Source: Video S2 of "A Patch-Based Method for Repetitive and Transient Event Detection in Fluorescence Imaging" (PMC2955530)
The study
The authors film M10 melanoma cells stably expressing Langerin-YFP, a transmembrane receptor that is endocytosed and recycled, by wide-field or TIRF microscopy. They develop software to detect fluorescent spots that suddenly appear or vanish, as distinct from spots that move sideways, and apply it to untreated and perturbed cells.

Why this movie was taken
It is a wide-field example of an untreated cell (labelled WT) with the detection output drawn on it. The grey image is Langerin-YFP, a maximum projection of 4 planes, 512×512 pixels, 200 ms exposure, one stack per second for about 2 min; no scale bar. The blue line is the automatic cell outline. Green circles mark spots scored as appearing, red circles as vanishing. The side panel gives settings, frame number and what seem to be an event count and green/red percentages. Upper graph: mean intensity inside (orange) and outside (grey) the cell; lower graph: patch-distance histogram with fitted curve. The caption puts the detections on the right; in this file the cell is on the left.

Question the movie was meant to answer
How do Langerin-YFP spots behave over time, and which changes does the software score as events, when and where?

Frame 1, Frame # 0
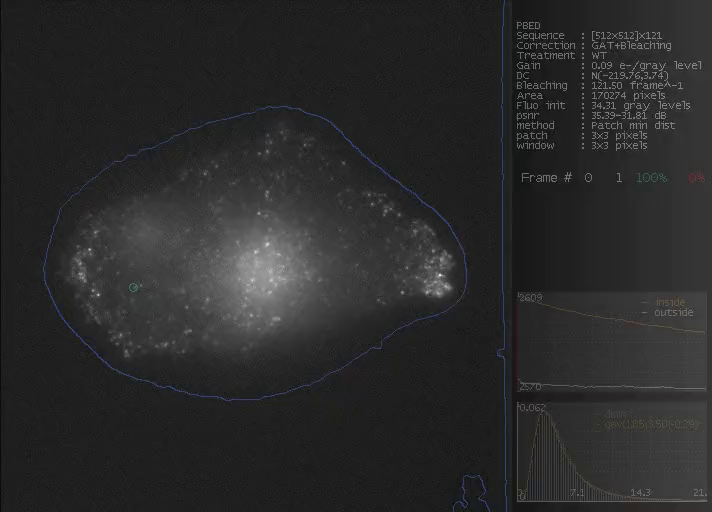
This melanoma cell is continuously cycling Langerin, a transmembrane lectin receptor, between its surface and internal membranes. In other work on these cells, Langerin is internalised into early endosomes, passes through a Rab11-positive recycling compartment and returns in carriers that fuse with the plasma membrane. YFP marks the receptor wherever it sits, so a spot could be an endosome, a recycling carrier or a receptor cluster at the surface.

The untreated cell has a polarised steady-state distribution: discrete puncta crowd its narrow end and line the opposite margin, with sparser ones along the upper edge. Around the cell's middle, puncta sit within a broad glow, probably the pericentral recycling compartment plus out-of-focus receptor in the thickest part of the cell.

The movie asks which spots appear or vanish rather than travel. Vanishing could mean fusion and receptor dispersal; appearing could mean receptor concentrating into a vesicle. Either could also be a carrier crossing the imaged depth, which the projection cannot separate. So far the software scores one event, an appearance inward of the broad margin and away from the densest clusters; a single frame cannot reveal its cause. The intensity curve, plotted for the whole recording, falls gradually inside the cell, consistent with YFP bleaching rather than receptor loss.

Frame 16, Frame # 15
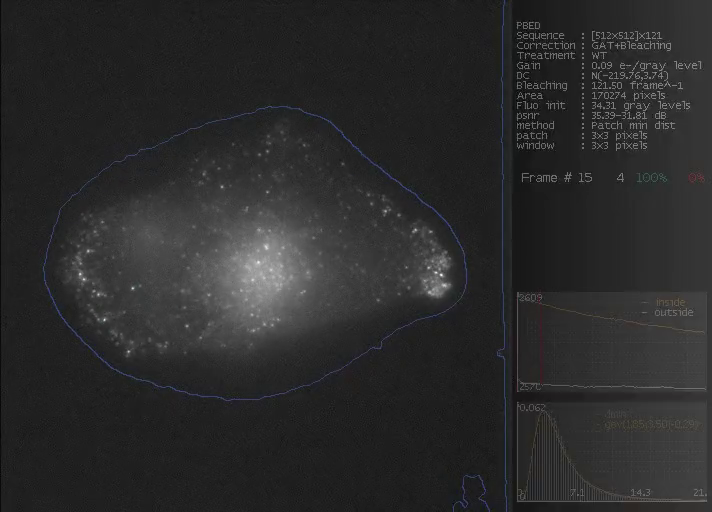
Over these 15 seconds or so, the cell keeps redistributing Langerin among small carriers without changing its overall layout. Puncta in the middle and along the upper edge change arrangement from one moment to the next, while the crowds at the narrow end and broad margin and the central glow stay put. Constant exchange through stable compartments would produce this.

The count, apparently cumulative, rises only from one to four, all appearances, so most of this motion is being treated as travel. The first event gives a bright punctum from Frame 1 that holds its place through Frame 15. Sudden onset followed by arrest argues against a brief pass through the imaged depth and suggests a receptor-loaded endosome or a docked or tethered carrier.

The latest gain, marked at Frame 14 on the lower broad margin, shows as a bright new punctum one second later. Marks can therefore come a second before the change they report. The other marks lie inward of the narrow end (Frame 2, with no lasting punctum) and in its lower crowd (Frame 9).

No disappearance has been scored, but four events are too few to suggest that uptake exceeds fusion; fusions within crowded or blurred regions could also be missed.

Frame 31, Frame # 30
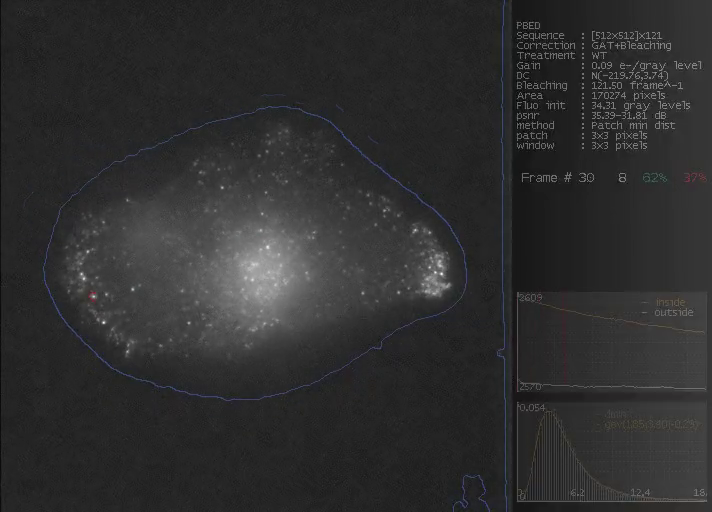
The cell is now probably losing receptor carriers as well as gaining them, as expected if Langerin is both taken up and returned to the surface. The count rises from four to eight, and the percentages correspond to three vanishings and only one further appearance.

The three scored losses look different. Inside the narrow-end crowd, signal at the Frame 20 site drops abruptly by about a third a second later; fusion of a recycling carrier would fit, but no spreading of receptor is resolved and movement out of the imaged depth remains possible. At Frame 23, on the lower edge near the broad margin, one of two paired puncta probably edges away and dims, which is movement rather than release. The latest marked spot, at the broad margin, is still bright, so its loss is not yet visible here.

The spot behind the first appearance has held its place for about 30 seconds, strengthening the case for a tethered carrier or stationary endosome. The peripheral crowds and central glow keep their layout, so these few losses have not visibly depleted them.

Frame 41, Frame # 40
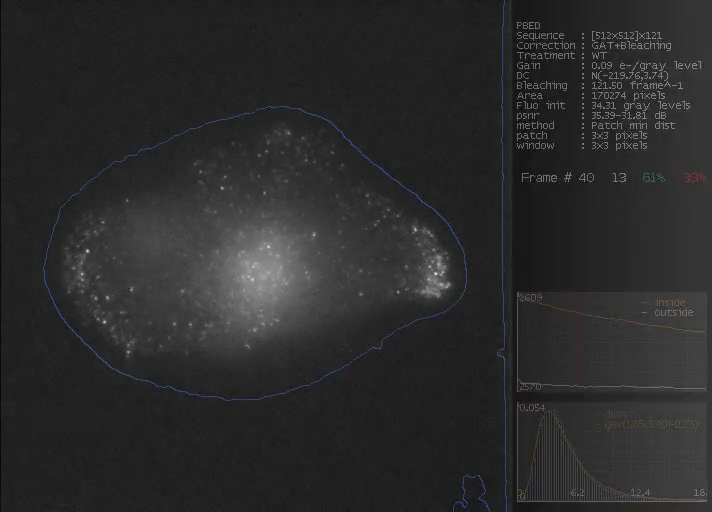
The cell gains a Langerin carrier outside the dense crowds, while another carrier produces two scored events simply by moving. Between Frames 30 and 40 the count rises from 8 to 13. The percentages correspond to three more appearances and two more vanishings, so the total is eight to five.

One appearance, at Frame 33, lies on the flank of the central glow facing the narrow end. A bright Langerin punctum stands there a second later, beside weaker puncta visible since about Frame 30, and holds its place, looking dimmer at Frame 40. A carrier arriving and pausing would fit, as would an endosome moving into focus.

The punctum behind the very first event, still for over 30 seconds, now steps about two spot-widths toward the broad margin and back. An appearance is marked at the outer end of this excursion (Frame 36) and a vanishing on the return (Frame 39), although the punctum never disappears. A quick hop can therefore be scored as gain and loss.

On the upper margin near the narrow end, the marks at Frames 33 and 37 fall on puncta already present beforehand; their signal falls to about half by Frame 40, as departure from focus, dispersal or fusion would allow. The overall layout persists.

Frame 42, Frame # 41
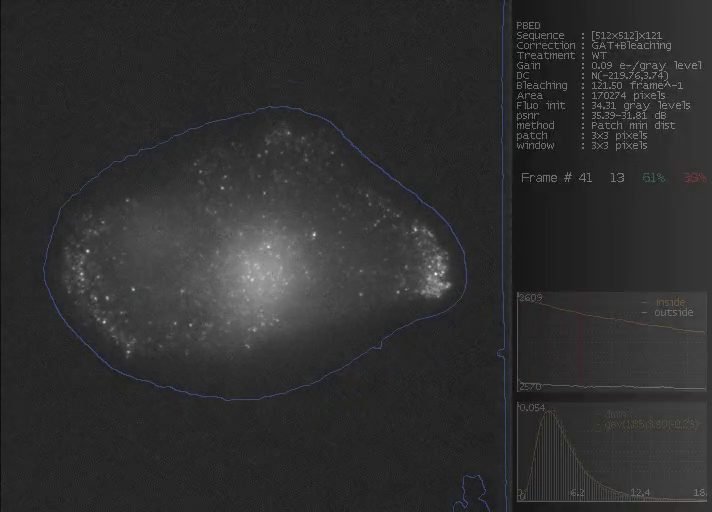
The cell makes no scored change in this one-second step. The count stays at 13 and the percentages are unchanged, so no Langerin spot was judged to appear or vanish. The crowds at the narrow end and broad margin, and the glow around the middle, keep their layout. At roughly 13 scored events in 41 seconds, a second without one is expected and does not mean trafficking has paused; carriers that only shift sideways are not meant to be counted.

A spot on the flank of the central glow facing the narrow end, apparently the one that appeared at Frame 33, is still in place and looks at least as bright as at Frame 40. The dimming I noted there was therefore probably a fluctuation, such as slight movement in depth, rather than the start of receptor loss. Its persistence for about eight seconds favours a paused carrier or stationary endosome over one that fused on arrival.

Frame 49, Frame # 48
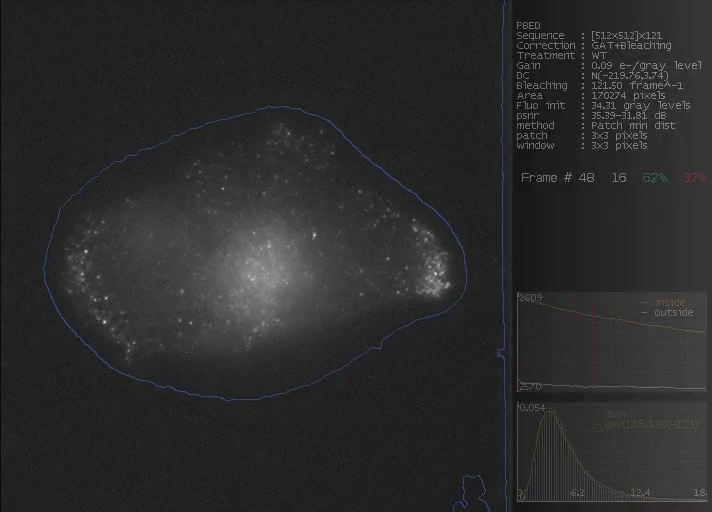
The cell's first-scored Langerin carrier, in place inward of the broad margin since Frame 1, now leaves, and the narrow end then gains two. The count rises from 13 to 16, with percentages matching ten appearances and six vanishings.

The carrier is still bright when marked as vanishing at Frame 42. One second later a dimmer punctum stands about two to three spot-widths farther toward the cell centre, its old site is empty, and it stays near the new position through Frame 45 before disappearing at Frame 46. An inward step by the same carrier, perhaps along a microtubule, explains this better than fusion where it was marked. Its real loss, which is not scored, could be release or departure from focus.

At Frame 46, an appearance is marked in the upper part of the narrow-end crowd. At Frame 47 another follows just inward of it, where a spot absent at Frame 41 is visible at Frame 48. These could be arriving carriers or newly loaded endosomes. The spot on the flank of the central glow persists, about 15 seconds after Frame 33, strengthening the case for a paused carrier or stationary endosome.

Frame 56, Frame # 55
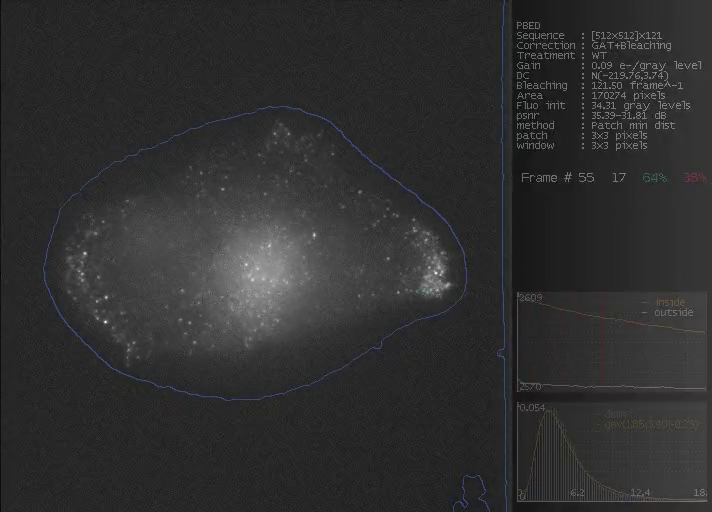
The cell goes about six seconds without a scored gain or loss, then adds another Langerin carrier at the narrow end. The count stays at 16 through Frame 54 and reaches 17 at Frame 55, with percentages matching eleven appearances and six vanishings. The new appearance is marked at the inner, lower edge of the narrow-end crowd, making it the third appearance in a row in or beside that region. This end may be a favoured site for carrier arrival or endosome loading, but its many puncta also give more chances for detection, and three events cannot separate these.

Receptor traffic did not stop during the gap. Puncta within the narrow-end crowd, near the upper edge and over the central glow change arrangement or brightness without being scored, consistent with short movements or shifts in depth. The spot on the flank of the central glow is still in place about 22 seconds after Frame 33, so it is behaving as a long-lived, nearly immobile carrier or endosome.

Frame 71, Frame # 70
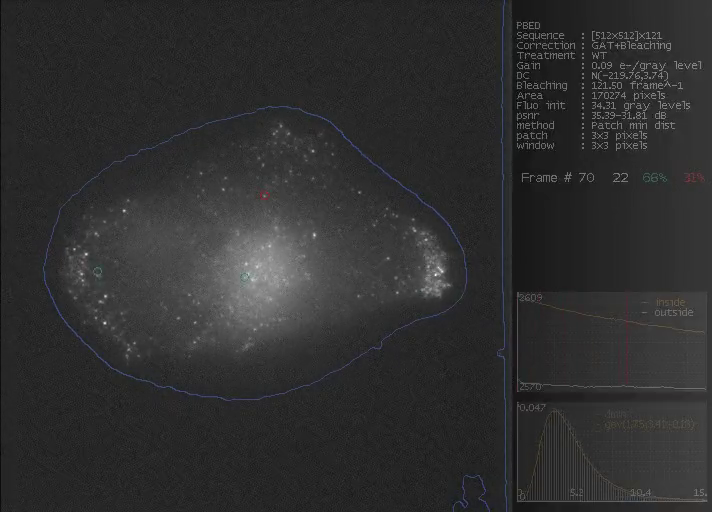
The cell is still exchanging Langerin carriers, but scored events come in an irregular run: the count stays at 17 through Frame 62, reaches 18 at Frame 63 and 19 at Frame 69, then jumps to 22 at Frame 70. The percentages now match fifteen appearances and seven vanishings. With so few events, this bunching could be chance rather than coordinated release.

The gains are spread out. One, at Frame 63 on the outer broad margin, leaves a punctum that stays put; another, at Frame 69 inward of the narrow end, shows as a new punctum by Frame 70; the last two are marked over the central glow and inward of the broad margin. The narrow end is therefore not specially favoured. The central one could be a carrier leaving the recycling compartment or an endosome entering focus. The vanishing spot, between the glow and upper edge, is still visible within its mark, so fusion cannot be judged yet.

Another bright spot, near the upper part of the broad margin, is clear by Frame 58 and persists without raising the count, suggesting that it moved in sideways or brightened gradually. The stationary spot flanking the glow has lasted about 37 seconds.

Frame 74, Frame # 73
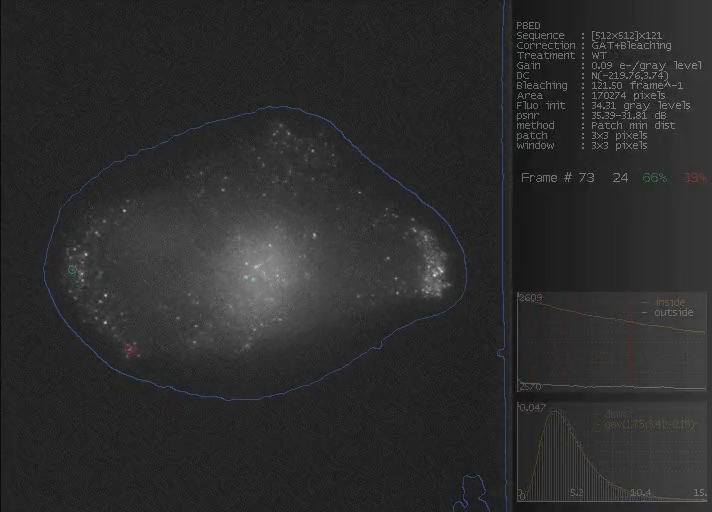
The cell keeps a carrier that was scored as lost, while a newly gained carrier over the glow dims in place. The spot marked as vanishing at Frame 70, between the central glow and the upper edge, is still there at Frame 73 with little change in brightness, only jittering by about a spot-width. So far this is restless movement, not fusion.

Over the glow, the spot scored as appearing at Frame 70 is bright at Frames 71 and 72 and weaker, but still in place, at Frame 73. Slight movement in depth or gradual receptor loss would explain this better than departure sideways. The other Frame 70 gain, inward of the broad margin, falls beside a carrier that was already there and now becomes smeared and shifts, so it is probably a movement.

After two seconds at 22, the count reaches 24, with percentages matching sixteen appearances and eight vanishings. The new vanishing lies at the lower end of the broad margin, its spot dimmer but still visible; an appearance is marked near that margin's outer side. The spot flanking the glow persists at about 40 seconds, so carrier behaviour clearly differs within this cell.

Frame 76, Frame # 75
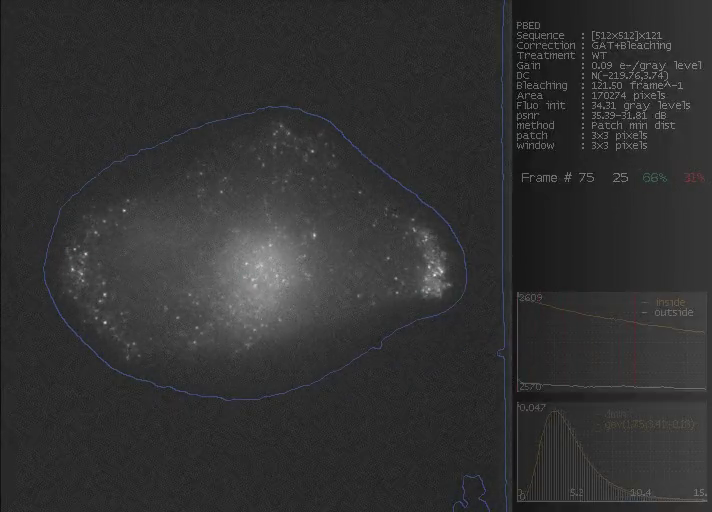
A Langerin carrier now appears to run from the upper part of the cell toward its centre, without being scored. The punctum between the glow and upper edge, marked as vanishing back at Frame 70, is still in place at Frame 74. At Frame 75 it is replaced by a streak pointing toward the central glow, with a punctum near its inner end, about five spot-widths away. The four planes of a stack are taken in succession, so a carrier moving during the stack would be drawn out like this. Fast transport toward the probable recycling compartment, perhaps along a microtubule, fits better than fusion where it stood.

The count rises from 24 to 25 at Frame 74 and stays there, with percentages matching seventeen appearances and still eight vanishings. The gains marked at the broad margin at Frames 73 and 74 now show as separate new puncta, one on its outer side and one just inward, either arriving carriers or endosomes coming into focus.

At the margin's lower end, the spot scored as vanishing at Frame 73 is gone while its neighbours remain. The spot flanking the glow is still in place about 42 seconds after it appeared.

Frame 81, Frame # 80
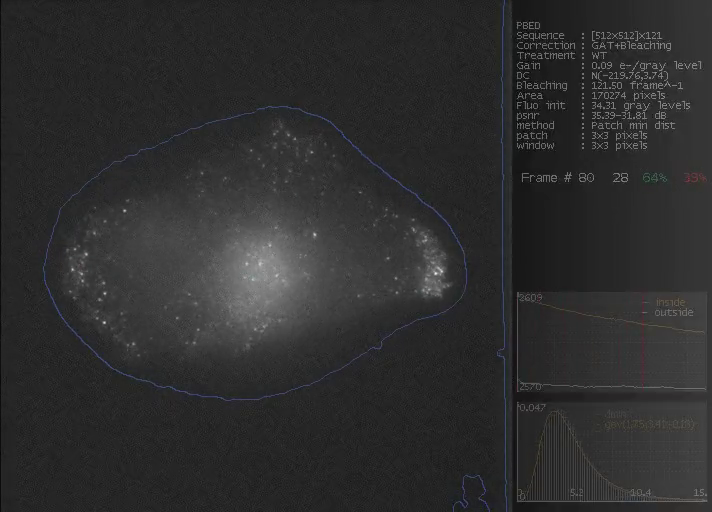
The cell gains one Langerin carrier and loses two, this time away from the dense crowds at its two ends. The count rises from 25 to 27 at Frame 76 and to 28 at Frame 78, then holds, with percentages matching eighteen appearances and ten vanishings. The appearance, among the puncta along the upper edge, leaves a punctum that is steady from Frame 77.

The first loss is between that edge and the broad margin. The punctum marked at Frame 76 does not vanish then; it steps about a spot-width or two sideways, remains distinct at Frame 78 and is gone at Frame 79. Movement followed by release or departure from focus would fit. The second, at the lower border of the central glow, concerns a punctum visible only at Frames 77 and 78, so brief that a pass through the imaged depth is at least as likely as docking and fusion.

Losses are therefore not confined to the peripheral clusters, so any fusion may be spread widely. The spot flanking the glow persists about 47 seconds after Frame 33, and the overall receptor layout is unchanged.

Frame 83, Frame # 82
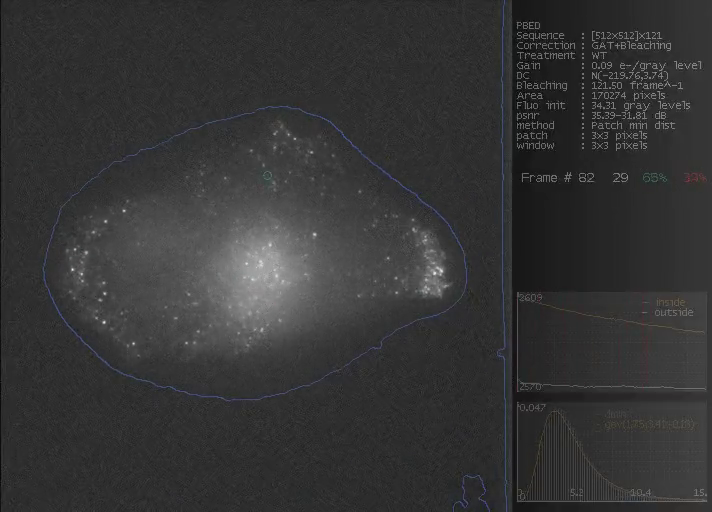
The software scores one more gain of a Langerin carrier, in the sparsely populated region between the upper-edge puncta and the central glow. The count stays at 28 through Frame 81 and reaches 29 at Frame 82, with percentages matching nineteen appearances and ten vanishings. No clear punctum is visible inside the mark yet. In several earlier gains the punctum showed only one second after its mark, so how much receptor this carrier holds, and whether it is arriving or coming into focus, cannot be judged from this frame.

This follows the recent appearance scored among the upper-edge puncta, but two events do not establish a favoured site. Appearances still outnumber vanishings, yet this need not mean net uptake, because a carrier can appear abruptly and then leave sideways without being counted. The spot flanking the glow remains in place about 49 seconds after Frame 33, and the peripheral crowds are unchanged.

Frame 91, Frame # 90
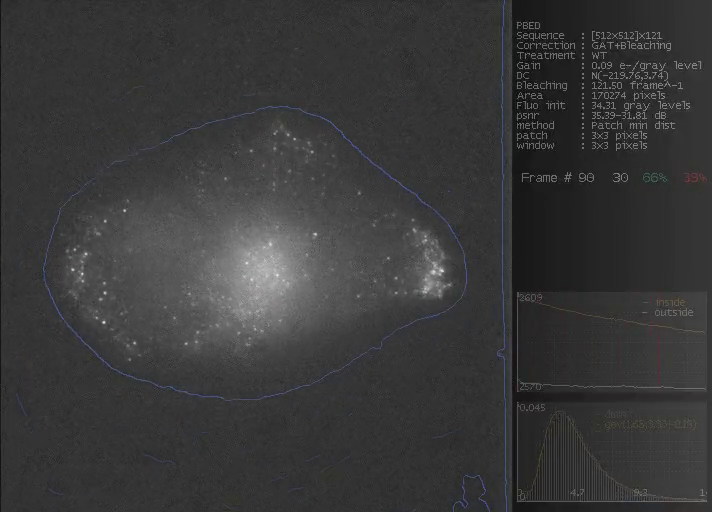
The cell briefly hosts one Langerin carrier between the upper-edge puncta and the central glow, and the software counts it twice. A bright punctum stands at the Frame 82 site from Frame 83 to Frame 86, shifting by about a spot-width or so between frames, and is gone at Frame 87. The second appearance, marked at Frame 85, falls on or beside this same punctum, so one restless carrier explains both marks. Its loss is not scored, which shows that real departures can be missed. A carrier pausing for about four seconds and then moving off, leaving focus or fusing would all fit; no receptor spread is resolved.

The count stays at 29 through Frame 84 and reaches 30 at Frame 85, matching twenty appearances and ten vanishings. No further event is scored through Frame 90, though puncta over the glow and inward of the narrow end still change arrangement, so trafficking continues. The spot flanking the glow has now lasted about 57 seconds, and the peripheral clusters keep their layout, consistent with a steady state maintained by exchange.

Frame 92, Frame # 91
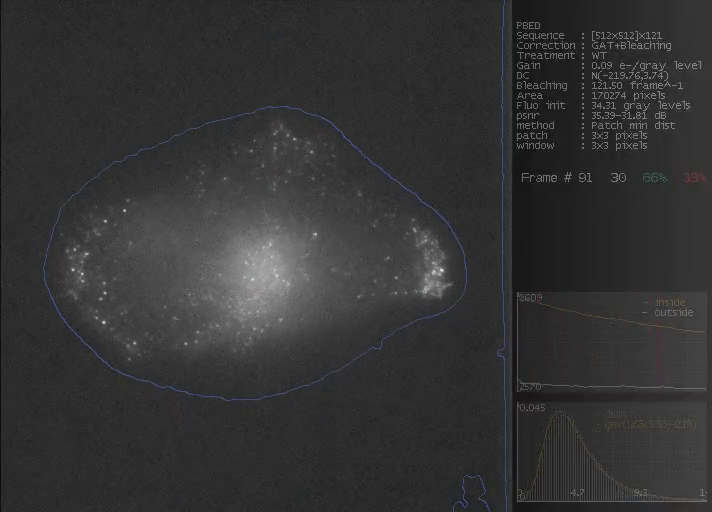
The cell makes no scored gain or loss of Langerin carriers in this one-second step: the count stays at 30, with twenty appearances and ten vanishings. At about one event every three seconds on average, a silent second is expected. No event has been scored since Frame 85, but pauses of similar length occurred earlier, so this does not show that recycling has slowed.

At the lower edge of the narrow-end crowd, a thin Langerin-bearing extension points toward the cell tip and looks much as it did over the preceding several seconds, so it is a standing structure rather than a carrier moving now. The rest of the crowd's outer edge lies about one to two spot-widths farther back than at the start. A slowly retracting end that leaves a fibre behind would give this picture, though that is a guess. The spot flanking the glow is still in place about 58 seconds after Frame 33, and the peripheral crowds and central glow keep their layout.

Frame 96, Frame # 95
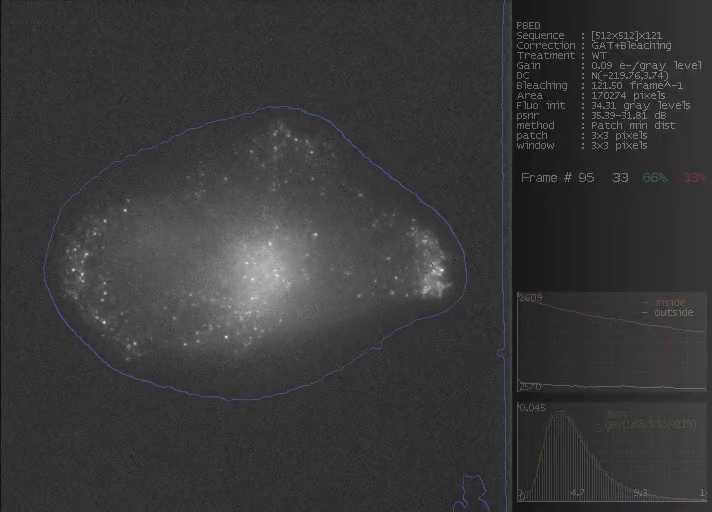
The cell gains one clear Langerin carrier, while a second carrier just inward of the lower narrow-end crowd produces a scored gain and a scored loss by moving. The count rises from 30 to 31 at Frame 92, then to 33 at Frame 94. The percentages now match twenty-two appearances and eleven vanishings.

The clear gain, at Frame 94, lies below the glow toward the broad margin. A bright punctum stands there at Frame 95 where none was visible before, as sudden arrival of a carrier or entry into focus would give.

Near the narrow end, a punctum that has been steady well before Frame 92 hops about one and a half spot-widths at Frame 93 and then jitters around the new place. The Frame 92 appearance is marked where it lands and the Frame 94 vanishing on or beside it, yet it stays bright at Frame 95. This is one carrier shifting its attachment or being briefly pulled, not delivery followed by fusion. The spot flanking the glow persists at about 62 seconds.

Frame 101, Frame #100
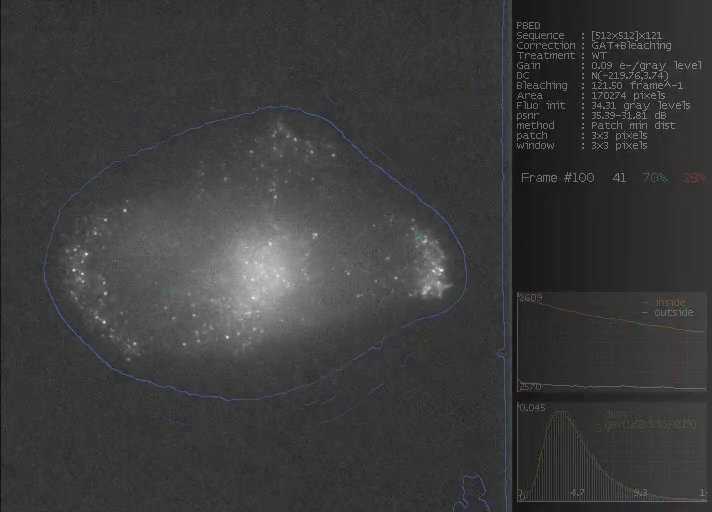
The cell now shows its densest run of scored changes, but much of it is movement of carriers already present. In five seconds the count rises from 33 to 41, with percentages matching seven appearances and one vanishing, for totals of 29 and 12.

Both Frame 96 gains, along the broad margin, fall on puncta that were there several seconds earlier and have shifted slightly; the lower one fades by Frame 99. At the lower end of that margin, the Frame 97 gain is followed by a new punctum, and the Frame 99 mark lies so close that both probably concern one short-lived carrier. The Frame 98 gain, between the upper edge and the glow, is the cleanest: a punctum absent before is bright at Frames 99 and 100, so this carrier at least paused. The two Frame 100 marks, in the upper narrow-end crowd and inward of the broad margin, show no new punctum yet. The burst is therefore poor evidence for coordinated delivery.

The loss marked at Frame 96 concerns the carrier that hopped at Frame 93 inward of the lower narrow-end crowd. It dims over Frames 98 to 99, a gradual fading that fits movement in depth as well as release. The spot flanking the glow persists at about 67 seconds.

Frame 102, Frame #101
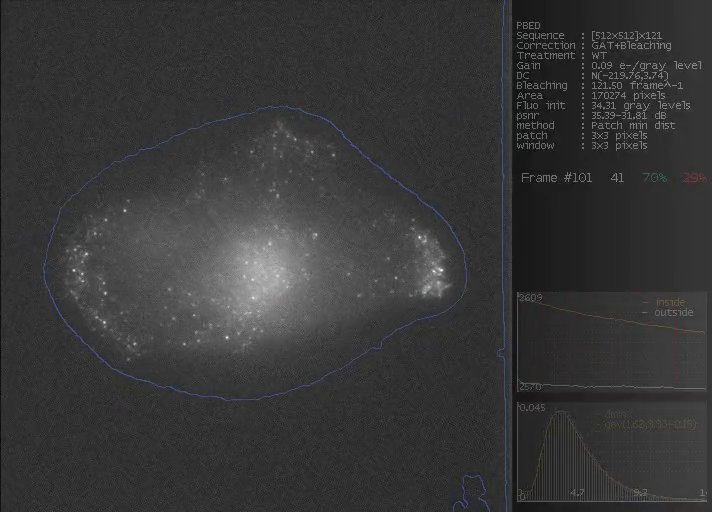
The cell now shows the two Langerin carriers whose gains were marked a second ago, although no new event is scored in this step. The count holds at 41, with 29 appearances and 12 vanishings. A bright punctum stands at the upper narrow-end site and a fainter one at the site inward of the broad margin, neither of which was visible at Frame 100. Both onsets are complete within one second, as a carrier arriving and stopping, or an endosome stepping into focus, would produce. An unchanged count therefore does not mean an unchanged cell.

Most other puncta, including those over the central glow and along the upper edge, keep their positions. Many carriers or endosomes are therefore nearly stationary on this timescale, probably tethered or paused between movements. The new punctum between the upper edge and the glow is still bright. Small texture differences across the cell come with video re-encoding and should not be read as trafficking. The spot flanking the glow persists about 68 seconds after Frame 33.

